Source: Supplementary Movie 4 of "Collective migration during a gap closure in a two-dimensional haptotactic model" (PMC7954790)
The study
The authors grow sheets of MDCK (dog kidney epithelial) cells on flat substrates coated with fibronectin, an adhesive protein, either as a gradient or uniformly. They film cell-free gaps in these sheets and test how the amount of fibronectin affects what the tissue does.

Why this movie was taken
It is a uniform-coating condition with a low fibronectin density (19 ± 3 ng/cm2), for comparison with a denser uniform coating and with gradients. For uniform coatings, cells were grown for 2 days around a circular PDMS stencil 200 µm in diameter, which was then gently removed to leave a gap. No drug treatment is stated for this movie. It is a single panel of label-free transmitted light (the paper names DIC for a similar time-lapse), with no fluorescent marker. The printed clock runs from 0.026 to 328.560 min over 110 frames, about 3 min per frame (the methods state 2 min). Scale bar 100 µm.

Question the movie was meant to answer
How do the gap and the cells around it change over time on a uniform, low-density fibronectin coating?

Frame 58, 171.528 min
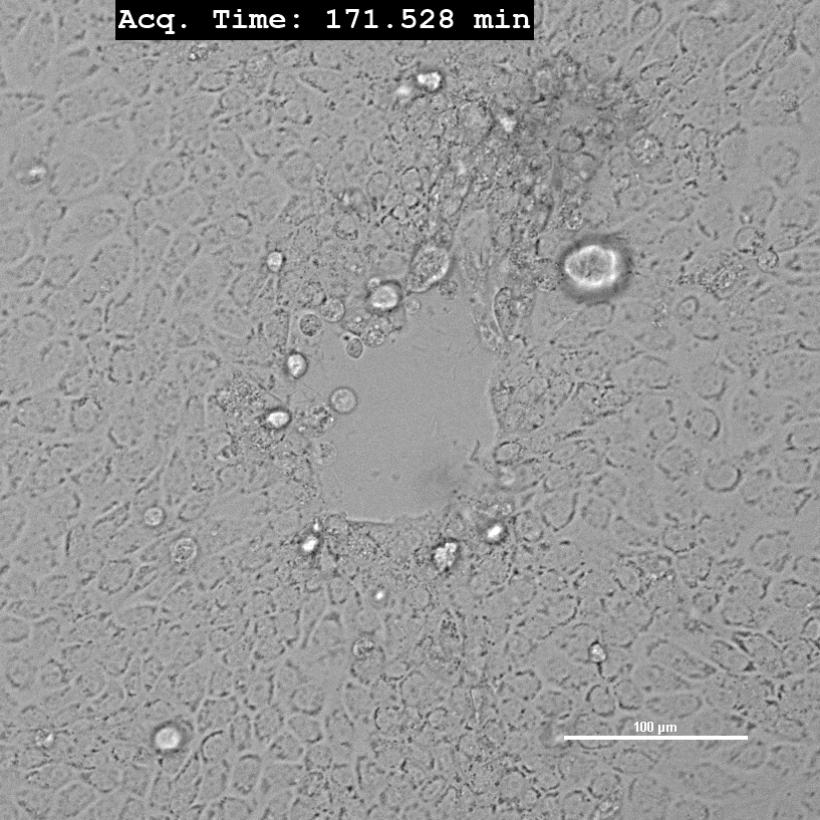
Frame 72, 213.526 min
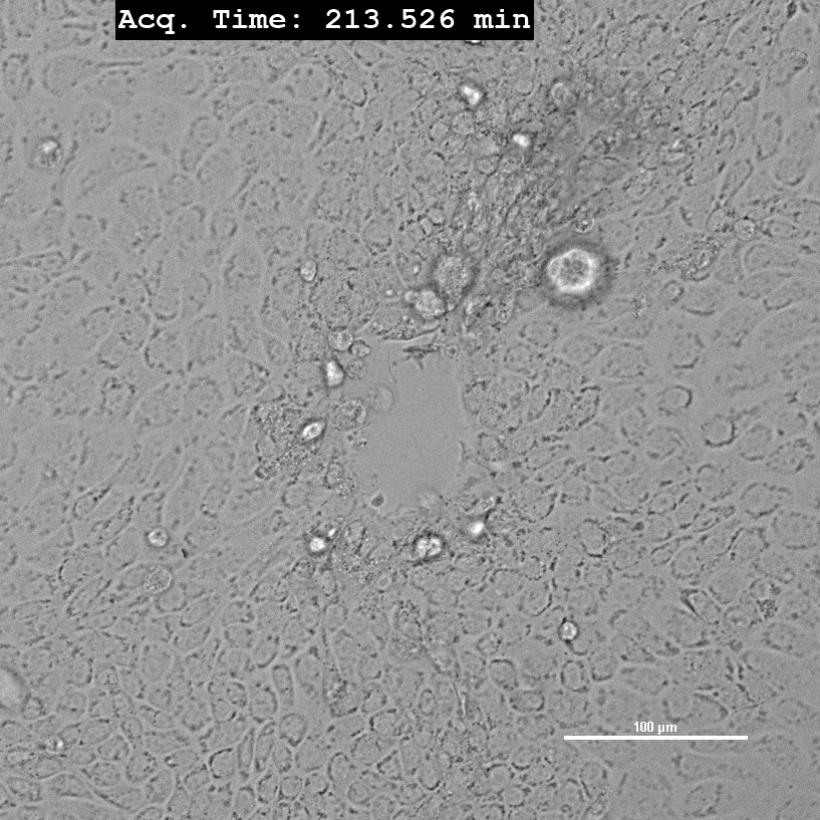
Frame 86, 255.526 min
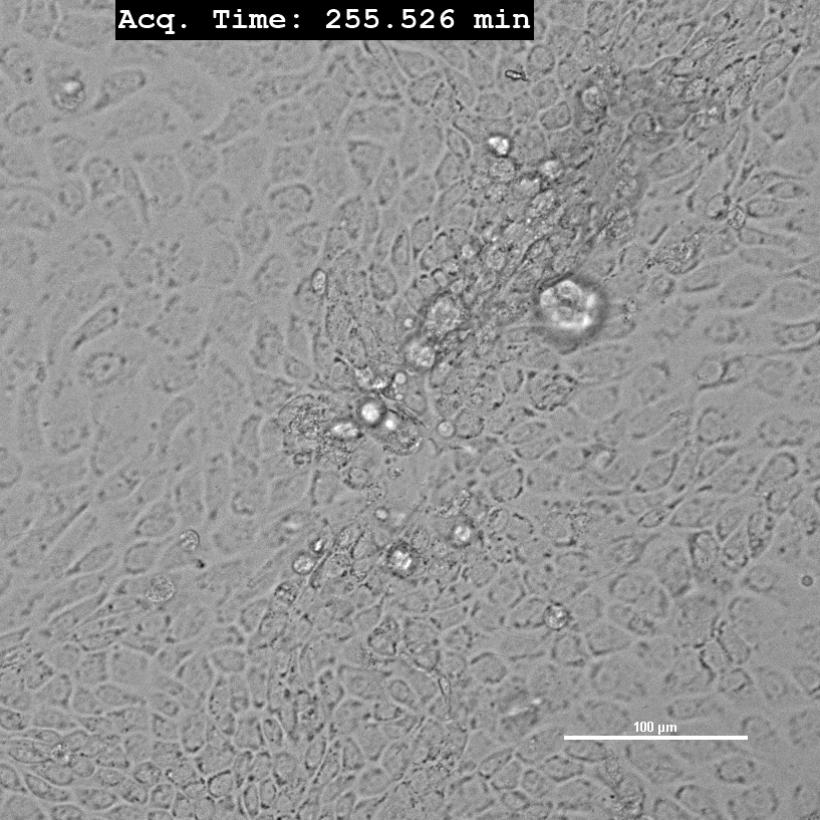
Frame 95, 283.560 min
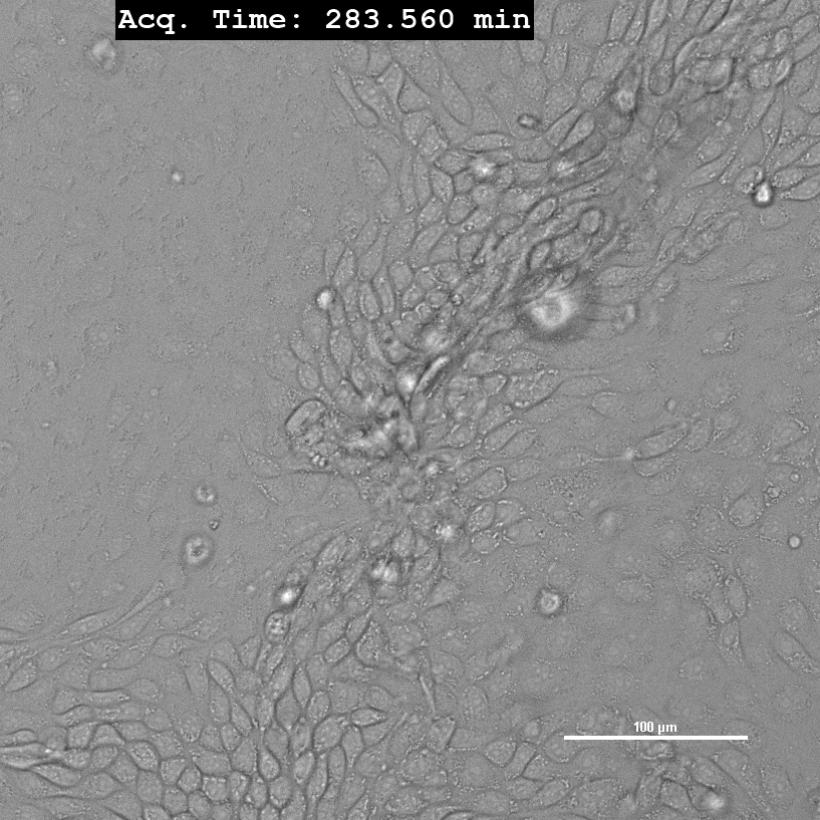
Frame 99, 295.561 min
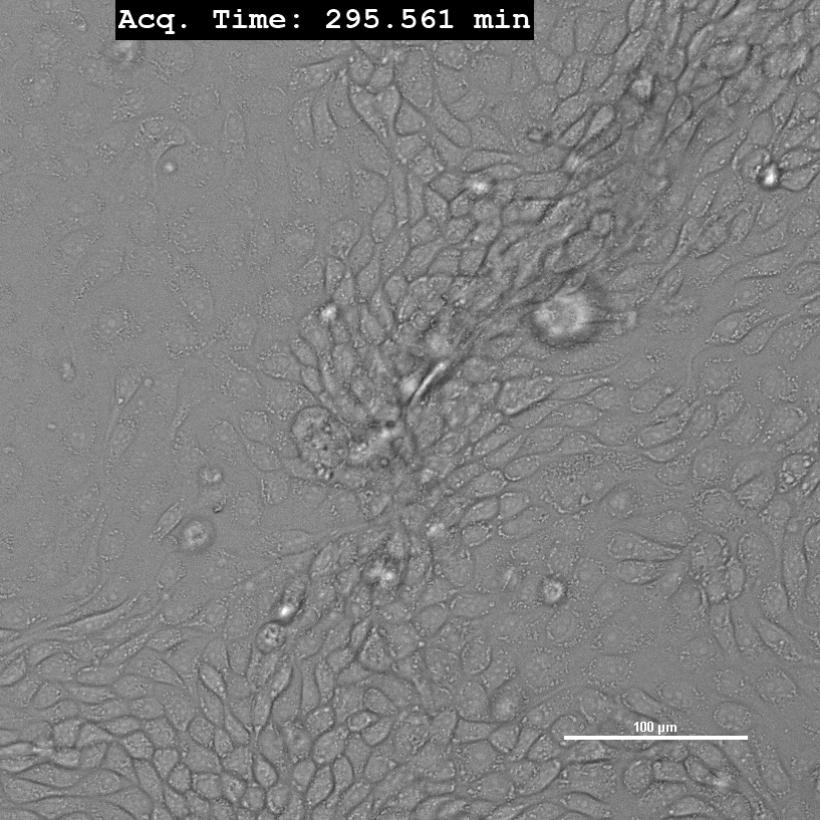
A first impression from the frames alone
Flow in the right-hand sheet turns by roughly a right angle around closure, then speeds up. Seen: one round cell can be followed on the contact sheets from about 156 min to the end. Before closure it travels mainly toward the gap, about 30 µm in 84 min (roughly 0.35 µm/min). After about 255 min that component almost stops and it moves upward, about 40 µm in 73 min, fastest near the end (about 0.7-0.8 µm/min). The rosette-like group nearby also moves mainly upward. Rounded cells at the lower-left seam move the other way, so this is not stage drift. Inference: the late streaming is not just leftover inward motion. The sheet appears to enter a different flow, perhaps when the free edge disappears or because the crowded band toward the former upper-right patch pulls on it. The notes report continued motion but not the turn. One tracked cell and approximate positions limit confidence.

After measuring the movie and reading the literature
Cell-sheet flow turns far away first
In one film of a closing hole in a kidney-cell sheet, the tissue on the right swung from moving toward the hole to streaming past it, and the turn began about 190 µm away, roughly an hour before the hole sealed, then reached nearer tissue later.

What could not be tested comes first: there is one movie of this condition, one gap and one side, with no gapless sheet, wider field or force map. Cause and any effect of fibronectin are open.

The turn itself is real. The tracked round cell first moves up-left toward the gap at 0.58 µm/min, slows to about 0.23, then moves straight up at 0.66-0.69, a turn of 50-60 degrees. The tissue around it agrees in heading within 13 degrees in 6 of 6 windows. The right-minus-left velocity, which stage drift cannot alter, turns by about 90 degrees by the end. An imposed shift was recovered correctly.

The timing argues against sealing as the main trigger. The gap is last clear around frames 85-88 (by eye). In the band at the level of the cell, tissue about 190 µm to the right turns at frame 68 and columns toward the gap follow at 72, 75, 78, 82, 89, 95 and 99: 8 of 8 in outside-in order, 5 of 8 before sealing, 3 of 8 at or after it. These windows overlap and amount to about four independent columns. The right edge already streamed up at 0.66 µm/min with the gap open. The cell turned near closure because the stream reached its position then.

Several measurements go the other way. Above this band few columns turn, or they turn nearly together; in the lower half the outer columns turn together or slightly inside-out; boundary speed varies from 0.6 to 2.2 µm/min with the criterion. The innermost columns overlap a refocus. In Movie 1 the right quadrant loses its inward motion around closure, though its sideways part depends on drift removal; in Movie 2 the right side stays mainly inward for three hours but tilts slowly at low speed. Sealing, or the shrinking gap, may therefore contribute.

My reading, at about 65%, is that a sheet-scale shear stream or swirl grew or drifted across the right sheet and displaced gap-directed flow. The upper-right patch is a weaker candidate, since tissue beyond it flows away.

The paper text and the figures opened (1 and 4) do not report flow direction; supplementary images S1-S7 were not seen, only their captions. The nearest opened work describes MDCK waves running back from the free edge at about 10 µm/min, with related wound waves and spontaneous swirls. What is left as new is one example of sideways flow taking over from the far side inward before sealing. An ordinary swirl is the safer account.

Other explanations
1) Loss of the free edge triggers the turn (first reader): about 17% as main cause. For: 3 of 8 columns, and the tracked cell's main turn (f89-93), fall at or after sealing; Movie 1 right quadrant stops moving inward around closure. Against: 5 of 8 columns turn up to an hour earlier and outside-in; Movie 2 shows only a slow tilt. It may act on the nearest rows in any case; earlier shrinking of the gap, as opposed to sealing, is not excluded.

2) Pull by the crowded upper-right patch or seam: about 10%. For: rows y 90-250 turn early, f61-70. Against: the right-edge stream is near vertical and passes it; flow at x>600, y<280 goes right and up (0.55,0.06). No forces measured.

3) Drift or refocus: about 2% for the whole effect. Against: right minus left also turns; outer columns turn in steady focus. For: x<600 overlaps the refocus at f90-94.

4) Cell slides over the sheet: about 3%. For: faster than its ring at f93-101. Against: headings agree within 13 deg in 6 of 6 windows.

Remaining 3%: other.

Within the best explanation, a swirl passively carried left is not excluded: tissue moved left at 0.2-0.4 µm/min against an apparent 1.3, but the low end of the boundary speeds (0.6) is near this.

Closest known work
Nearest opened: PMC5990758, MDCK strips with a free edge; velocity waves start at the front and run backward at about 10 µm/min; velocity correlations of about 200 µm are noted. Same: travelling velocity change in MDCK. Different: here heading changes, the order is toward the gap, and is slower.

PMC4109844 (opened): wound-healing waves of coordination, acceleration and directionality that run away from the wound. Different direction.

PMC7075903 (opened): persistent motility plus sheet elasticity gives swirls over ten or more cell sizes, in corneal sheets and models. It accounts for slow streams with no trigger.

PMC6131553 (abstract only): coordinated migration in keratinocytes without a wound edge.

Left as new: one example in which a sideways stream displaces gap-directed flow from the far side inward before sealing.

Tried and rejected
Automatic gap area fragmented, so closure was timed by eye. First velocimetry of Movie 2 had no valid scale and was rerun. A right-angle turn of the single cell was rejected. My earlier statement that Movie 2 shows no turn, and that turning is not a general result of sealing, is withdrawn: Movie 2 tilts slowly and Movie 1's right quadrant loses inward motion around closure. A pure threshold artefact is unlikely in y 400-720 (sigmoid fits) but the front is not uniform over rows.

